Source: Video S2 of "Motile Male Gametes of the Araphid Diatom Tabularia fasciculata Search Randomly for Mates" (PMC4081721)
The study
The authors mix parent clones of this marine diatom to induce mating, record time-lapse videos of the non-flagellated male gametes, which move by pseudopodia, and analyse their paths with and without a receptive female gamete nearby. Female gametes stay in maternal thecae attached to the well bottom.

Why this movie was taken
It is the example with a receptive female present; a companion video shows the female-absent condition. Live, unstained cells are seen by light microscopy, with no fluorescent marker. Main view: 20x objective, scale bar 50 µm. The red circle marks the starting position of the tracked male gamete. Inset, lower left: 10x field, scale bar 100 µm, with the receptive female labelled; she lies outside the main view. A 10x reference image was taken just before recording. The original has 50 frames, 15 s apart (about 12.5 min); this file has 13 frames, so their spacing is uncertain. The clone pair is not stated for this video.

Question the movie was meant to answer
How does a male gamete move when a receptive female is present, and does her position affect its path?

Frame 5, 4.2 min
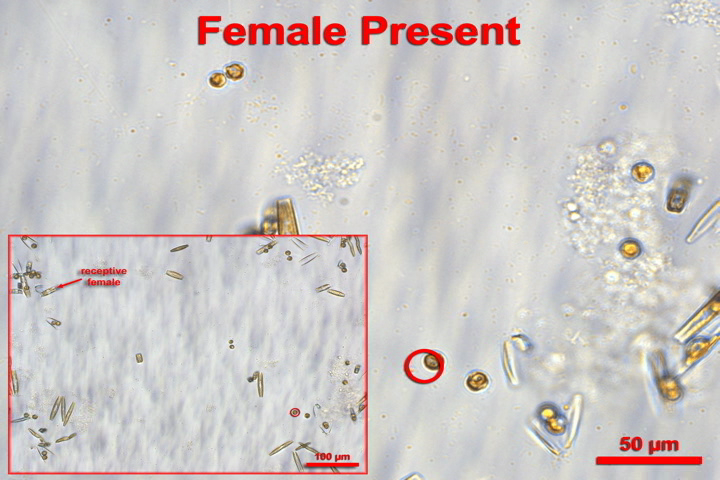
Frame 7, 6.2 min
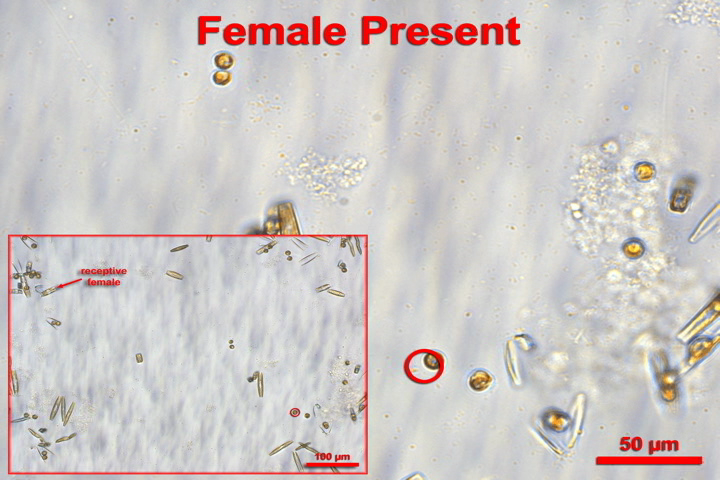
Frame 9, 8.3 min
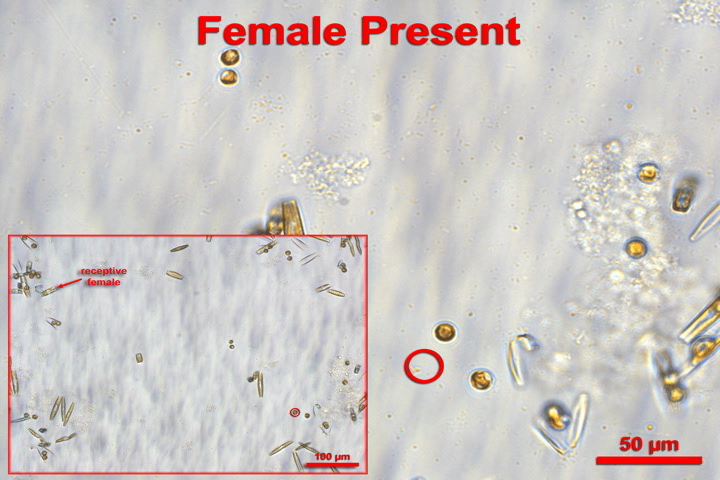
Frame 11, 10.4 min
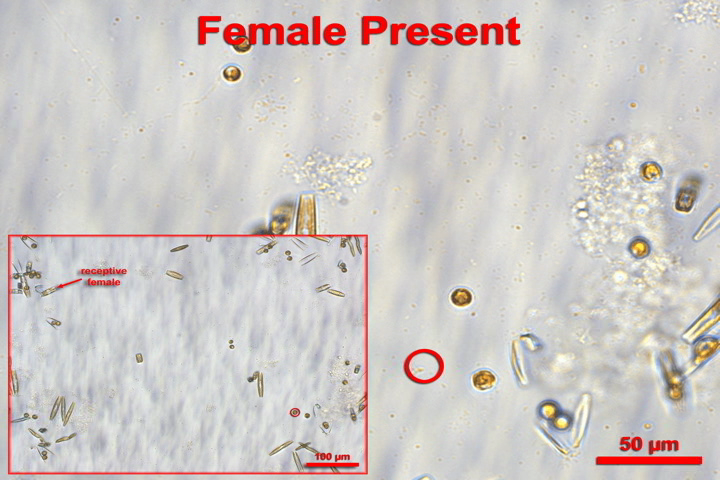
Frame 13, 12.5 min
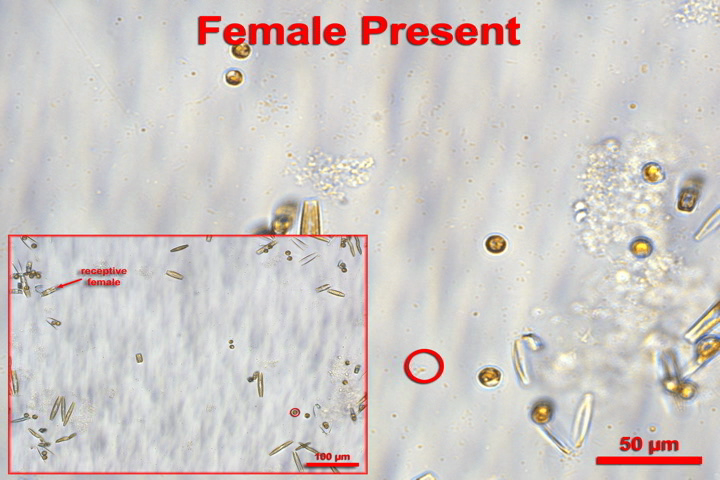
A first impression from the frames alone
The tracked male switches from near-rest to a straight, two-speed run without visible pseudopodia or clear turning. Seen: after about 6 min of almost no net travel, the cell keeps nearly one heading. It covers about 10 µm per minute (8.3-10.4 min), then about 15-16 µm per minute (10.4-12.5 min), with little pause between sampled frames. It stays round and evenly dark with a paler centre, unlike its neighbour, whose plastid pattern keeps changing. Known: these males are described as moving by pseudopodia. Inference: simple extend-grip-pull cycles would be expected to give stop-and-go steps, so the run may use a long thread shortened steadily, overlapping pulls, or gliding. The 1 min sampling could also average out short pulls.

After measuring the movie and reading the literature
One diatom male gamete's five-minute straight run
One diatom male gamete, after six minutes of jiggling in place, travelled about 64 µm in an almost straight line over five minutes; the paper very likely plots this cell as an outlier but describes outliers as making one sudden long step, and the 13 frames cannot show how the cell moved.

How this cell moved cannot be decided from this file. That would need sub-minute frames, a working thread detector and free tracer particles; the first and third are missing and my detector failed on two real threads. What follows concerns one cell.

Male gametes of Tabularia lack flagella and are described as moving with pseudopodia. The tracked male was said to rest and then run straight at two speeds without a visible pseudopodium.

The run is real. The field drifts right by about 8 µm and the picture is stretched sideways. After correction the cell nets 2.9 µm in the first six minutes, then 63.6 µm along a 63.8 µm path between frames 8 and 13, turning no more than 8 degrees. Steps are 10-12 µm for three intervals and 16 µm for two. My estimate of thermal jitter, about 3 µm per minute, could cover much of the rest phase but not the run.

It is 1 of 10 cells followed. None of the five others in the field travelled with it; the largest movement along its direction in those minutes was 7.8 µm, by the top pair, which had moved as much earlier. In Video S1, 0 of 4 cells ran straight; the target there jumps, turns and once curves while slowing.

Two parts of the note weaken. The runner's interior does change, at lower contrast than its neighbour's. The missing pseudopodium rests on eye comparison alone: threads appear in S1 frame 7 and on the neighbour in frame 10 but not ahead of the runner.

Video S1 suggests how pulling can look: a thread about 42 µm long, and one minute later the cell within 4 µm of its former tip. That is one event in another cell. Repeated pulling in a kept direction is my best inference; passive carriage remains possible because the still cells may be tethered. Smooth progress at one-minute sampling does not argue against stop-and-go.

The paper reports rest followed by sudden long travel. Fig. 7A very likely plots this cell as its highest point: uncorrected squared displacements for minutes 9-12 match plotted points, drift-corrected ones fit worse. The text says its outliers made a sudden long step; this one built up over five aligned steps. That narrow correction is what remains new. Whether headings persist in other males needs all 70 tracks. The nearest outside work, on Pseudostaurosira, already shows araphid males reeling in long threads.

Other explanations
1. Passive carriage by flow or sliding (20%). For: round cell, steady focus and heading, no thread seen. Against: 0 of 5 other cells move along with it; the neighbour, 28 µm away at frame 8, moves 2.8 µm. But: two are embedded and the others may be tethered, and the top pair did shift 7.8 µm the same way in frames 8-13, although it had shifted 10.2 µm in frames 1-7. Not excluded.
2. Gliding without pseudopodia (10%). For: no thread seen. Against: no such mechanism in the papers read.
3. Pulled by a thread from another cell (8%). For: Pseudostaurosira threads are sticky and draw objects. Against: no joining thread seen by eye, a weak test.
4. Thermal motion (<1%): my estimate for a 10.6 µm sphere is about 3 µm per min, about 7 µm in 5 min. It could account for much of the rest phase, so 'rest' need not mean active shuffling.
5. Drift or display scaling (<1%): measured and corrected.

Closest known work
Nearest: PMC4081721 (source; opened). Same: very likely this cell in Fig. 7A, rest then long travel. Left as new: in this one cell the long travel is five aligned one-minute steps, not one step.
PMC3202595 (Pseudostaurosira trainorii; opened, passages). Same: araphid male gametes with threads up to 84 µm, reeled in while spinning; random walk far from eggs. Differs: another species; direct travel only near eggs; no minute-scale straight run far from an egg in the passages read.
PMC5558960 (plagiogrammaceans; opened, passages). Same: males with one to three pseudopodia and a plotted path. Differs: cells elongate while moving; this runner stays round.
PMC2358978 (persistence in Dictyostelium and Polysphondylium amoebae; abstract opening only, not opened). Persistent motion without a signal, but not gametes.

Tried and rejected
Drift from tiny particles and the left granular patch was inconsistent; the right granular patch and theca were used. Segmentation failed under the red circle; refitted with the circle masked. First thread test confounded by circle and neighbours; the second responds to injected lines but fails on real threads. A rough top-pair centroid was replaced by cell fits, still partly masked by the title. One script failed on syntax, rerun as a check. Not testable in 13 frames: sub-minute pauses, tracer flow, true rotation.

